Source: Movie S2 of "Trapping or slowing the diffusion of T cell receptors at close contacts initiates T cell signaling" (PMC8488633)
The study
The authors attach different adducts to the TCR of T cells, let the cells settle on supported lipid bilayers that mimic an antigen-presenting cell, and test how TCR position and mobility relate to signalling.

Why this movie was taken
It is one of a set tracking single TCRs with different adducts. Jurkat T cells were sparsely labelled with Alexa-555-conjugated UFab, a short anti-CD3ε Fab fragment not tethered to the bilayer. Left panel: Alexa-488-CD58 on the bilayer, the ligand of T cell CD2; yellow-green outlines mark thresholded CD58 accumulation zones, treated as close contacts. CD58 was imaged before and after tracking, so the left panel may be a still. Right panel: UFab-labelled TCRs as white spots, with the same outlines; magenta circles mark spots localised within the zones in each frame; track lines (30-frame depth) are coloured arbitrarily. TIRF microscopy, 200 frames at 33 Hz (about 6 s). Scale bar 2 µm.

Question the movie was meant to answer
How do individual UFab-bound TCRs move at the cell/bilayer interface, inside and outside the CD58 zones?

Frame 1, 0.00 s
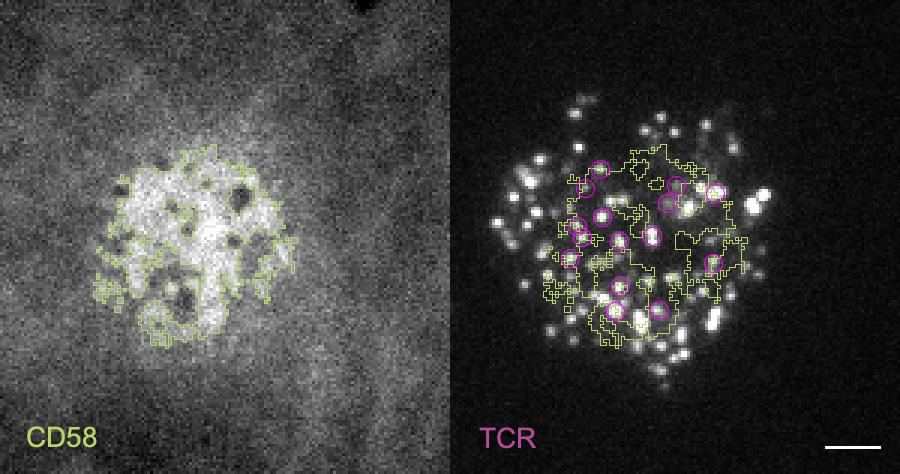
A Jurkat T cell has settled on a bilayer standing in for an antigen-presenting cell, and its CD2 has bound and gathered mobile CD58 beneath it. In other work, the CD2–CD58 bond holds the membranes roughly 13–15 nm apart, close to the span of a TCR–peptide–MHC complex; the tall phosphatase CD45 tends to be excluded from such gaps, which favours phosphorylation of TCRs by Lck. The UFab is short and not tethered to the bilayer, so it should let a TCR enter these gaps without anchoring it there. The experiment asks how such receptors move inside and outside them.

The contact is already established: CD58 is enriched over a patch about 7 µm across, with a ragged edge and internal gaps where the membrane is probably held farther away or adhesion is sparse. Labelled TCRs occupy a wider footprint, about 10 µm. Some fifteen are localised within the CD58 zones, but many sit in the surrounding membrane, near enough for TIRF excitation yet beyond the close contact, and a few lie in the gaps. UFab-bound TCRs are therefore neither confined to close contacts nor fully excluded. The brightest spots may be several unresolved receptors. One frame cannot reveal mobility.

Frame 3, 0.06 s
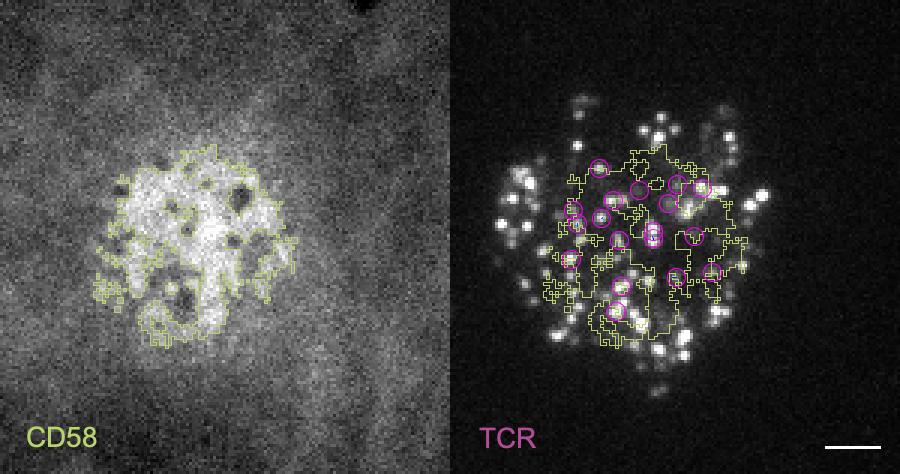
UFab-bound TCRs are already moving laterally in the T cell membrane, and some move very little. Within the CD58 zones, several bright receptors stay within about 0.1 µm of where they were across three frames, while a fainter one near the zone edge appears to shift about 0.3 µm in the last step, if it is the same molecule. Outside the contact, several spots shift or regroup and others hold their positions, so a clear difference between the two regions cannot be claimed yet. Thermal diffusion is probably enough to explain this: at about 0.05 µm²/s, the rate measured elsewhere for TCRs on Jurkat cells (PMC6628812), a receptor would move roughly 0.1 µm in this time.

A bright elongated spot near the middle of the contact is now localised as two, supporting the idea that some bright spots hold more than one receptor. Another in-zone spot dims and is lost, through bleaching, blinking or movement. The changing set of faint localisations may partly reflect detection and does not show net entry of TCRs.

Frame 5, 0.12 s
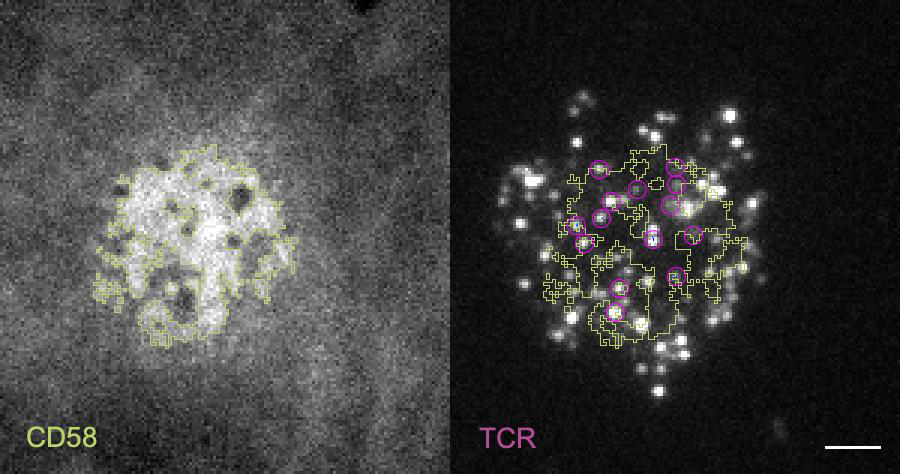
UFab-bound TCRs now show mixed mobility inside the close contact, while the receptors around it rearrange more visibly. Within the CD58 zones, several bright receptors stay within about 0.1 µm of where they were. In 0.06 s that is about the distance an ordinary TCR would diffuse, so the dwell does not yet show confinement. Crowding by CD2–CD58 bonds or coupling to cortical actin could slow them, but longer dwells are needed to tell.

Outside, the lateral group changes arrangement, and spots near the cell margin brighten or disappear within one or two frames. These receptors may diffuse faster in less constrained membrane. Membrane moving toward or away from the bilayer could also change their TIRF brightness, and blinking remains possible.

Only one receptor of the central pair is now localised, although a dimmer glow persists beside it, so the other has not clearly left. TCR signal also persists in a CD58-poor gap, showing that membrane there remains within TIRF range despite little CD58 binding.

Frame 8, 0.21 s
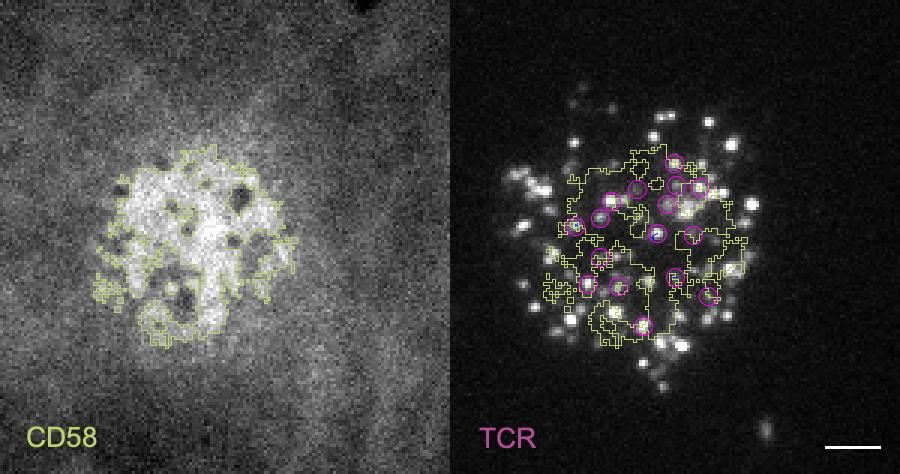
UFab-bound TCRs in the close contact continue to divide into near-stationary and shifting receptors. At least five within the CD58 zones have now stayed within roughly 0.1 µm for about 0.2 s. Free diffusion at about 0.05 µm²/s would carry a typical receptor about 0.2 µm, with a few staying closer by chance, so these dwells lean toward slower motion or transient confinement without proving it.

The central pair, still elongated through 0.18 s, becomes one compact spot about 0.15 µm from where the pair was last localised. The receptors may have converged, or one may have bleached, blinked or left, so this track need not show one TCR's path.

Outside the contact, the dense lateral group spreads from a clump into several spots, which suits receptors diffusing independently, though movement of the membrane beneath them is possible. Near the contact's lower edge, one bright TCR loses its in-zone mark and another gains one with little displacement, so neither counts as exit or entry.

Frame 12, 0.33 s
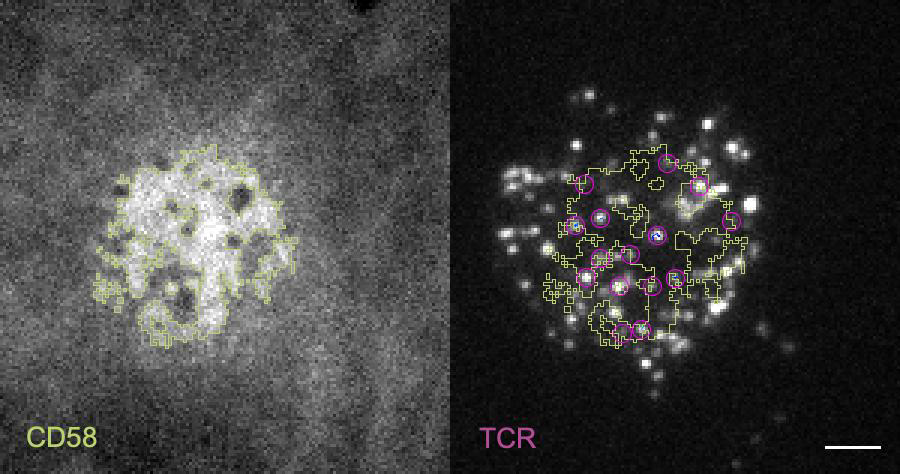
Over about a third of a second, part of the TCR population in the close contact has held its place while receptors around the contact have kept rearranging. At least four within the CD58 zones, including the central one and one at the lateral edge, still lie within about 0.1 µm of where they were at 0.21 s. Such persistence strengthens the case for slow or transiently confined diffusion, though it cannot separate crowding from actin coupling. The central spot stays single and compact, so its partner more probably bleached, blinked or left than converged with it.

Elsewhere in the zones, one bright receptor fades and loses its mark; bleaching, blinking or movement could explain it. About fifteen receptors remain localised, so there is no sign of net entry or exclusion.

Outside, the lateral group tightens and then loosens, while the bright group below the contact breaks into dimmer spots. Independent diffusion fits, although membrane fluctuation could contribute. Faint, short-lived spots beyond the cell are probably loose or bilayer-stuck UFab rather than TCRs.

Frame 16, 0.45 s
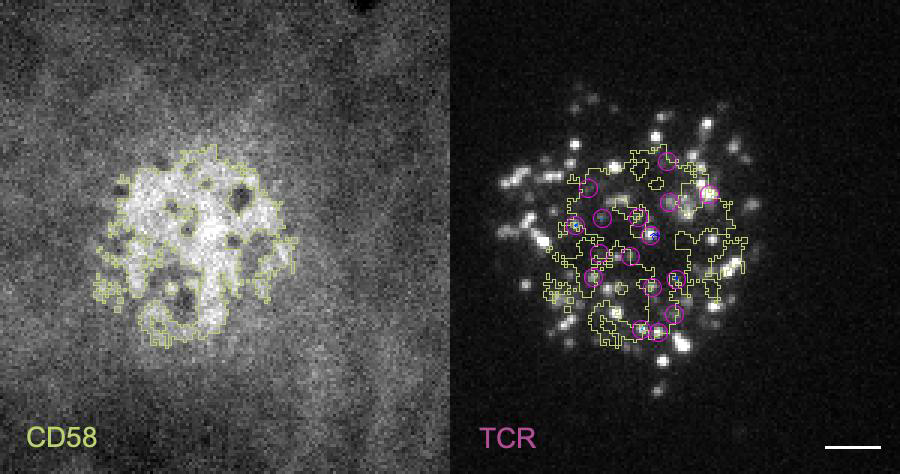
Some UFab-bound TCRs that had been nearly stationary are now shifting, so their confinement looks transient rather than fixed. The central receptor holds its place until 0.39 s, then moves about 0.2 µm in two frames. Another, toward the side of the close contact, drifts roughly 0.25 µm while staying within the CD58 zones. At least three others, including the one at the lateral edge, remain within about 0.1 µm. Brief trapping by crowded adhesion bonds or cortical actin fits this mixture, but slow random diffusion could also produce such pauses and steps.

A receptor on a small CD58 island within the lower gap loses its mark after 0.39 s. A spot about 0.4 µm away, in CD58-poor membrane, had already brightened by 0.36 s while the first was still lit, so these are probably two neighbouring receptors and no boundary crossing is shown.

Outside, the lateral group draws into short rows, and a very bright marginal spot drops sharply after 0.39 s, through bleaching, blinking, receptor departure or membrane lifting. In-zone localisations stay near fifteen, without evidence of net exclusion.

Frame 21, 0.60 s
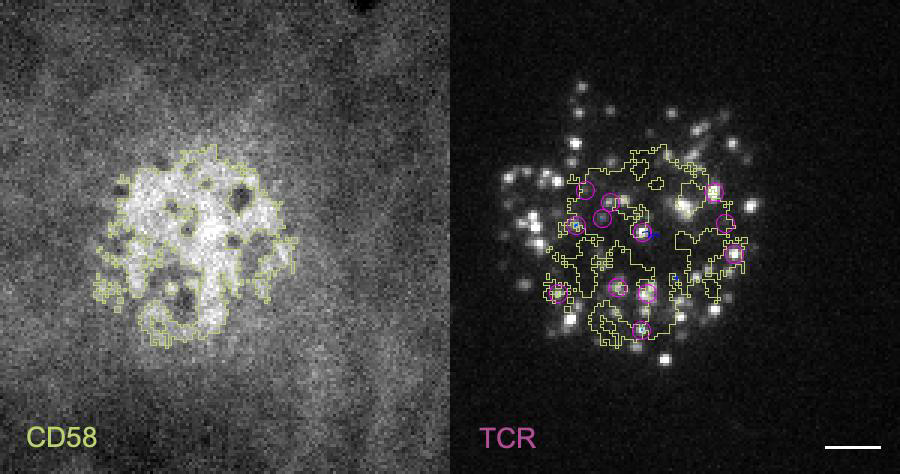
Slow UFab-bound TCRs persist on both sides of the close-contact boundary, so CD2–CD58 crowding alone cannot explain slow movement. Three receptors within the CD58 zones, including the long-held one at the lateral edge, stay within about 0.1 µm for 0.15 s, but so does a bright one well outside, beyond the upper edge. Coupling to cortical actin could act in both places; a spot stuck to the bilayer is possible for the outer one.

The central receptor dwells until 0.57 s, then steps about 0.2 µm in one frame, again suggesting pauses rather than lasting capture. At the opposite lateral edge, an elongated bright spot resolves into two about 0.5 µm apart, probably separate receptors, before one is lost.

Another receptor loses its mark, regains it at the same place and loses it again, which fits blinking or marginal detection rather than exit. In-zone localisations fluctuate between about 12 and 17, so the current low is not evidence of exclusion. Outside, the lateral group bunches and spreads again.

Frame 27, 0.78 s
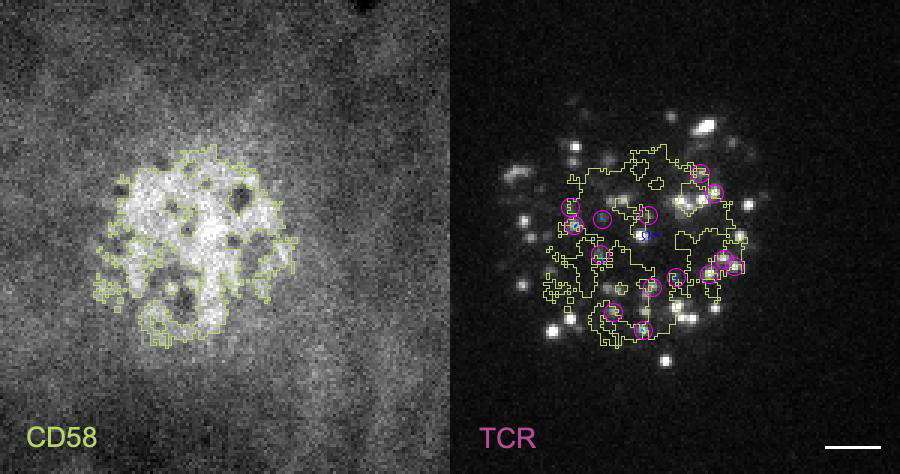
One patch of membrane outside the close contact is losing visible TCRs while the CD58 zones keep theirs. The lateral group, about ten bright spots, smears into short streaks by 0.72 s and is reduced to a few spots and a faint blur by 0.78 s. Its combined signal falls by about 40% from 0.60 s, against about 12% in the zones and in the rest of the outer membrane. So local a loss suggests that this membrane lifted within the TIRF field, though receptors dispersing could contribute. Beyond the upper edge, a row of spots draws into one bright, elongated signal, probably receptors coming within the resolution limit or membrane nearing the bilayer.

Inside, about fourteen receptors are localised, and at least three, including the one at the edge facing the lateral group, stay within about 0.1 µm for 0.18 s. At the opposite edge, one of the bright pair holds until 0.69 s and a spot then appears about 0.5 µm inward; several receptors crowd there, so identity is uncertain. The central receptor loses its mark after 0.72 s while staying bright and moving only about 0.1 µm, which suggests a shift across a local zone boundary or a detection failure, not escape from the contact.

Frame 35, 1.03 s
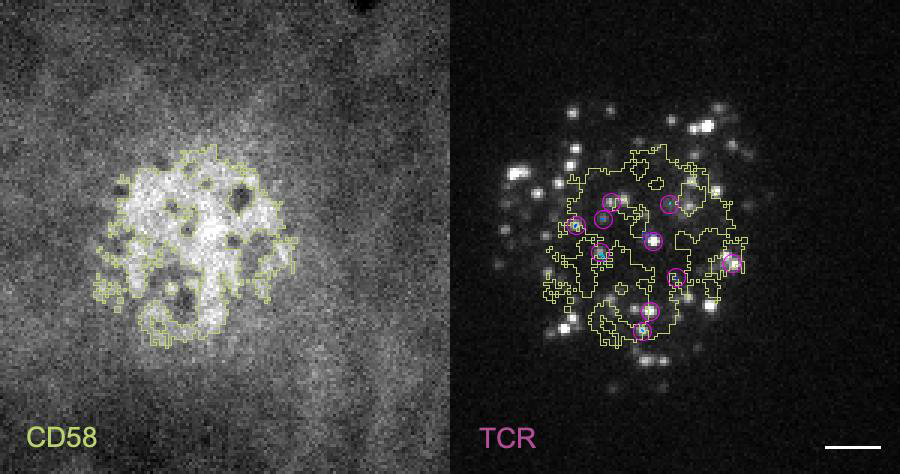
Outside the close contact, the lateral membrane regains some of its visible TCRs, so part of the loss at 0.78 s was reversible. The row of the group farther toward the upper edge stays streaked until about 0.91 s, then brightens into compact spots and nearly regains its earlier signal. The cluster below it stays at about half, leaving the whole group near two-thirds of its level at 0.60 s. Partial return argues against bleaching as the only cause and suits membrane settling back toward the bilayer in one place before another, although arriving receptors could contribute. The elongated signal beyond the upper edge resolves into two adjoining spots, supporting several receptors there.

Inside the CD58 zones, at least three UFab-bound TCRs remain within about 0.1 µm for 0.25 s. The central receptor instead creeps about 0.5 µm in small steps, most of it after 0.81 s. Its mark returns by 0.87 s, confirming that it did not escape the contact. Such movement still fits slow diffusion; drift on cortical actin is possible, but its stationary neighbours rule out whole-cell sliding.

In-zone localisations fall to about ten, below the earlier range, but with marks blinking on and off this does not yet show exclusion.

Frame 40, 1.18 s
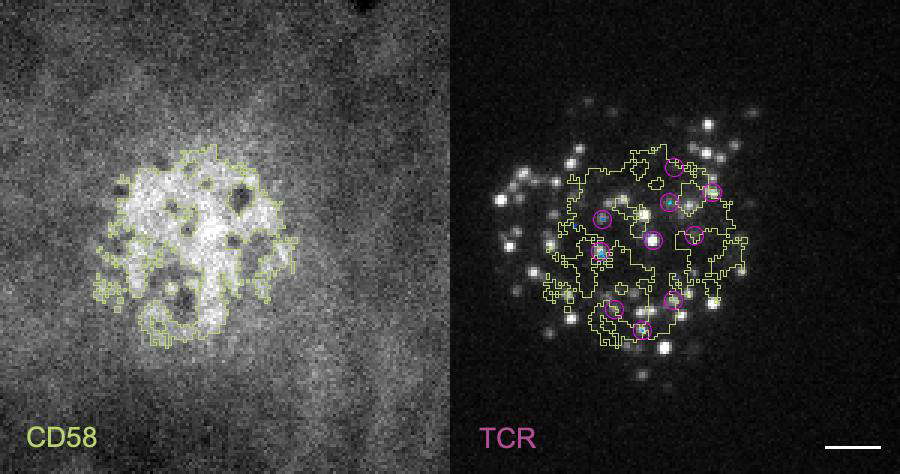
Most of the slow TCRs in the close contact remain held, and the central receptor has rejoined them. After creeping about 0.5 µm, it now stays within 0.1 µm for 0.15 s, as do at least three other in-zone receptors. Alternating dwell and movement fits transient confinement, or slow random diffusion, better than steady transport on actin.

The receptor at the lateral edge, held within about 0.1 µm since the start, goes dark in place between 1.15 and 1.18 s, as a bleached or blinking dye would. Near the contact's lower edge, a bright receptor dims abruptly at 1.12 s without changing place and then loses its mark, for which dye loss is again likelier than exit. In a CD58-poor gap near the central receptor, a TCR signal appears at 1.12 s, vanishes and returns at the same spot, through blinking or brief membrane fluctuation.

Outside, the lateral group spreads from a bright cluster into an arc of separate spots, consistent with freer diffusion, while one bright receptor beyond the upper edge stays put. In-zone localisations rise to about thirteen before returning to ten, so the earlier low was not exclusion.

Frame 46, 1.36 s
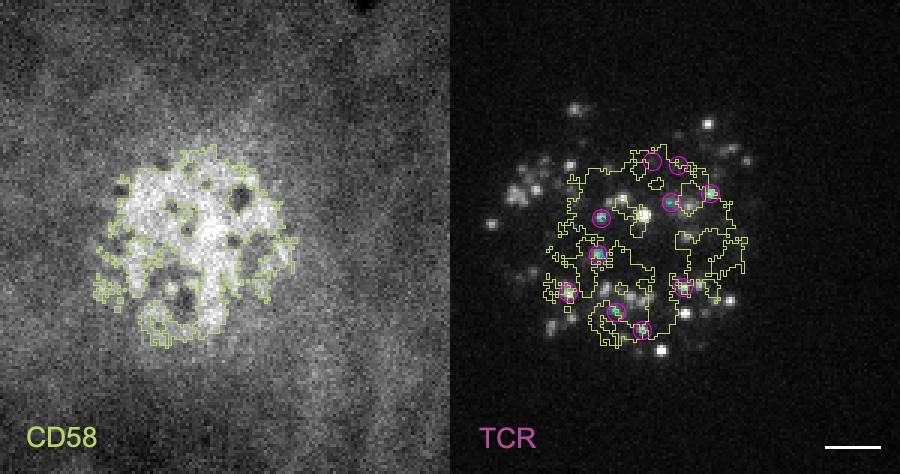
The central receptor, having alternated between holding and creeping, goes dark in one frame between 1.24 and 1.27 s without leaving its place, and does not return by 1.36 s. Bleaching or long blinking of its Alexa-555 explains this better than escape, and loss in essentially one step suggests one labelled TCR rather than a cluster. Its bright neighbour in the CD58-poor gap only dims and recovers in place.

Six other UFab-bound TCRs in the CD58 zones stay within about 0.1 µm for 0.18 s. A bright receptor just below the contact does the same, again showing that slow movement does not require close contact.

Outside, the lateral group blurs into a dim clump, then separates partly into spots. This repeats the earlier smear and fits freely diffusing receptors in fluctuating membrane. Several dim spots also gather in a gap in the lower contact, source unclear. In-zone localisations swing from about fifteen to eight and back to ten, so no net exclusion is shown.

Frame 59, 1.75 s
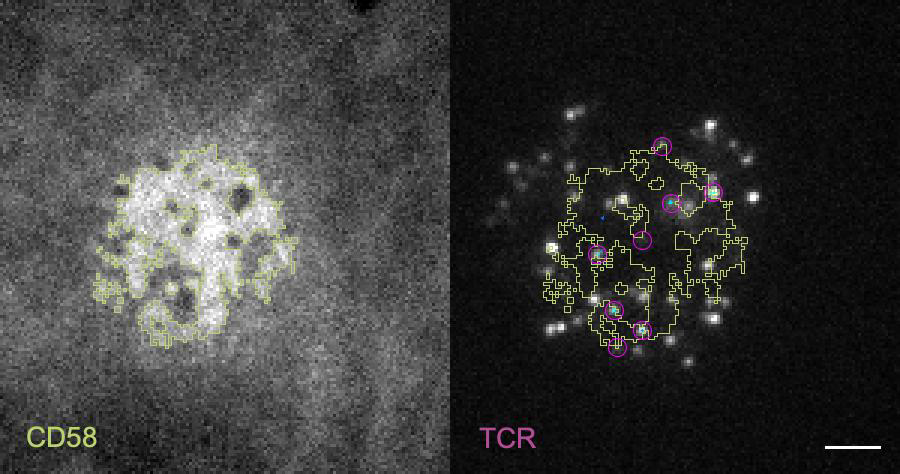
Long-held UFab-bound TCRs persist inside the CD58 zones, and the slow population loses members mainly when their dyes go dark. Five in-zone receptors stay within about 0.1 µm over 0.39 s, when free diffusion at 0.05 µm²/s would typically carry each about 0.3 µm. That strengthens the case for confinement or very slow diffusion. A sixth holds until about 1.6 s and then vanishes in place, probably bleached or blinking. One of the five loses its mark and regains it at the same spot.

In the lower CD58-poor gap, the dim signals become two or three bright spots. Two of them hold their places for much of the time from about 1.39 to 1.72 s, one beside the zone boundary, and then dim. TCRs can therefore pause in the gap as well as in the adjoining zone.

Outside, the lateral group separates into spots, then dims sharply by 1.75 s, as at 0.78 s, again suggesting that this membrane moves within the TIRF field. In-zone localisations swing between about five and thirteen, below early values; dye loss or fluctuating detection could explain the decline without exclusion.

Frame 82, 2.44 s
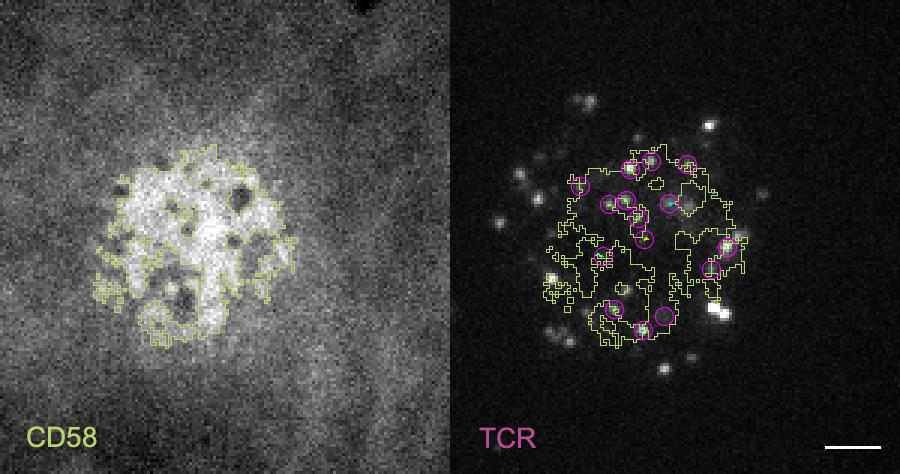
Part of the in-zone TCR population stays almost immobile for 0.69 s, in which free diffusion at 0.05 µm²/s would typically carry each about 0.4 µm. Three long-held receptors, and two more near the upper CD58-poor gaps, remain within about 0.1 µm, favouring lasting confinement or very slow diffusion. A fourth long-held spot stays lit but shifts about 0.2 µm, so holding is not absolute. The bright spot at the contact's upper lateral edge loses half its signal at 2.02 s and most of the rest by 2.17 s, in place. Two such steps suggest two labelled receptors held together and losing their dyes in turn.

In the lower gap, the signal beside the zone boundary keeps its place, with flickers, until about 2.14 s. Another spot reaches the small CD58 island within the gap by 2.20 s, stays within about 0.1 µm for three frames and then dims, with weaker marks recurring there. If this is one TCR, it entered CD58-rich membrane from the gap.

In-zone localisations rise from eight to about fifteen, so the earlier low was mostly fluctuating detection or receptor turnover. The lateral group outside reappears as sparse spots, again consistent with fluctuating membrane.

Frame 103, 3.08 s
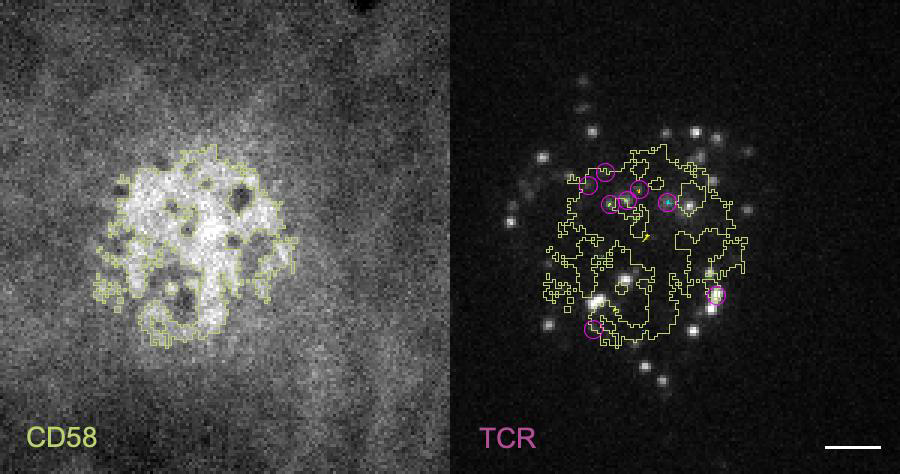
A small set of UFab-bound TCRs stays almost immobile in the close contact while other long-held ones go dark. Three in-zone receptors keep within about 0.1 µm for 0.64 s, against roughly 0.35 µm expected at 0.05 µm²/s. Another spot keeps its place in the upper CD58-poor gap, as it has since about 0.8 s, so near-immobility does not depend on local CD2–CD58 bonds; cortical actin or a protein obstacle could act in both places.

Two receptors near the contact's lower edge hold, then vanish without a visible step, one after about 2.87 s and the other after about 3.02 s, probably through bleaching or blinking. One upper in-zone spot disappears after 2.66 s; another, about 1 µm away, had already appeared by 2.63 s and then stays put. The two are lit together, so they are different TCRs.

Bright TCR signals are again present in and beside the lower gap at 3.08 s. Outside, spots keep rearranging. In-zone localisations fall from about fifteen to eight, dipping to five, without a lasting decline, so exclusion is not shown.

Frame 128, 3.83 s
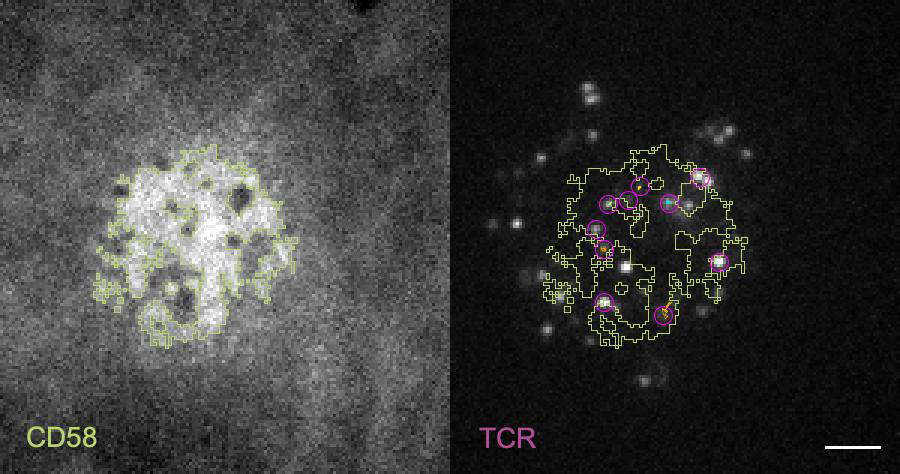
A few UFab-bound TCRs stay nearly immobile on both sides of the close-contact boundary, while others shift over small areas. Three long-held in-zone receptors, and the one in the upper CD58-poor gap, remain within about 0.1 µm over 0.75 s. A bright receptor below the contact holds just as tightly until 3.74 s, then is lost in one frame without moving, as a bleached or blinking dye would be. Slow movement therefore still does not require CD2–CD58 bonds.

In the lower gap, two shifting spots give way to one that pauses, moves about 0.3 µm and then holds from about 3.54 s, while another beside it stays at the zone edge. Receptors there can pause as well as move, possibly at shared actin or protein obstacles.

Near the lower edge, a mark appears to dwell, move about 0.3 µm by 3.71 s and return by 3.83 s. A faint signal there is interrupted by spots several times brighter, at 3.59 s and around 3.77 s, so at least two TCRs probably share this track and it need not show one receptor's path. In-zone localisations dip to about five and recover to nine, so there is no net exclusion.

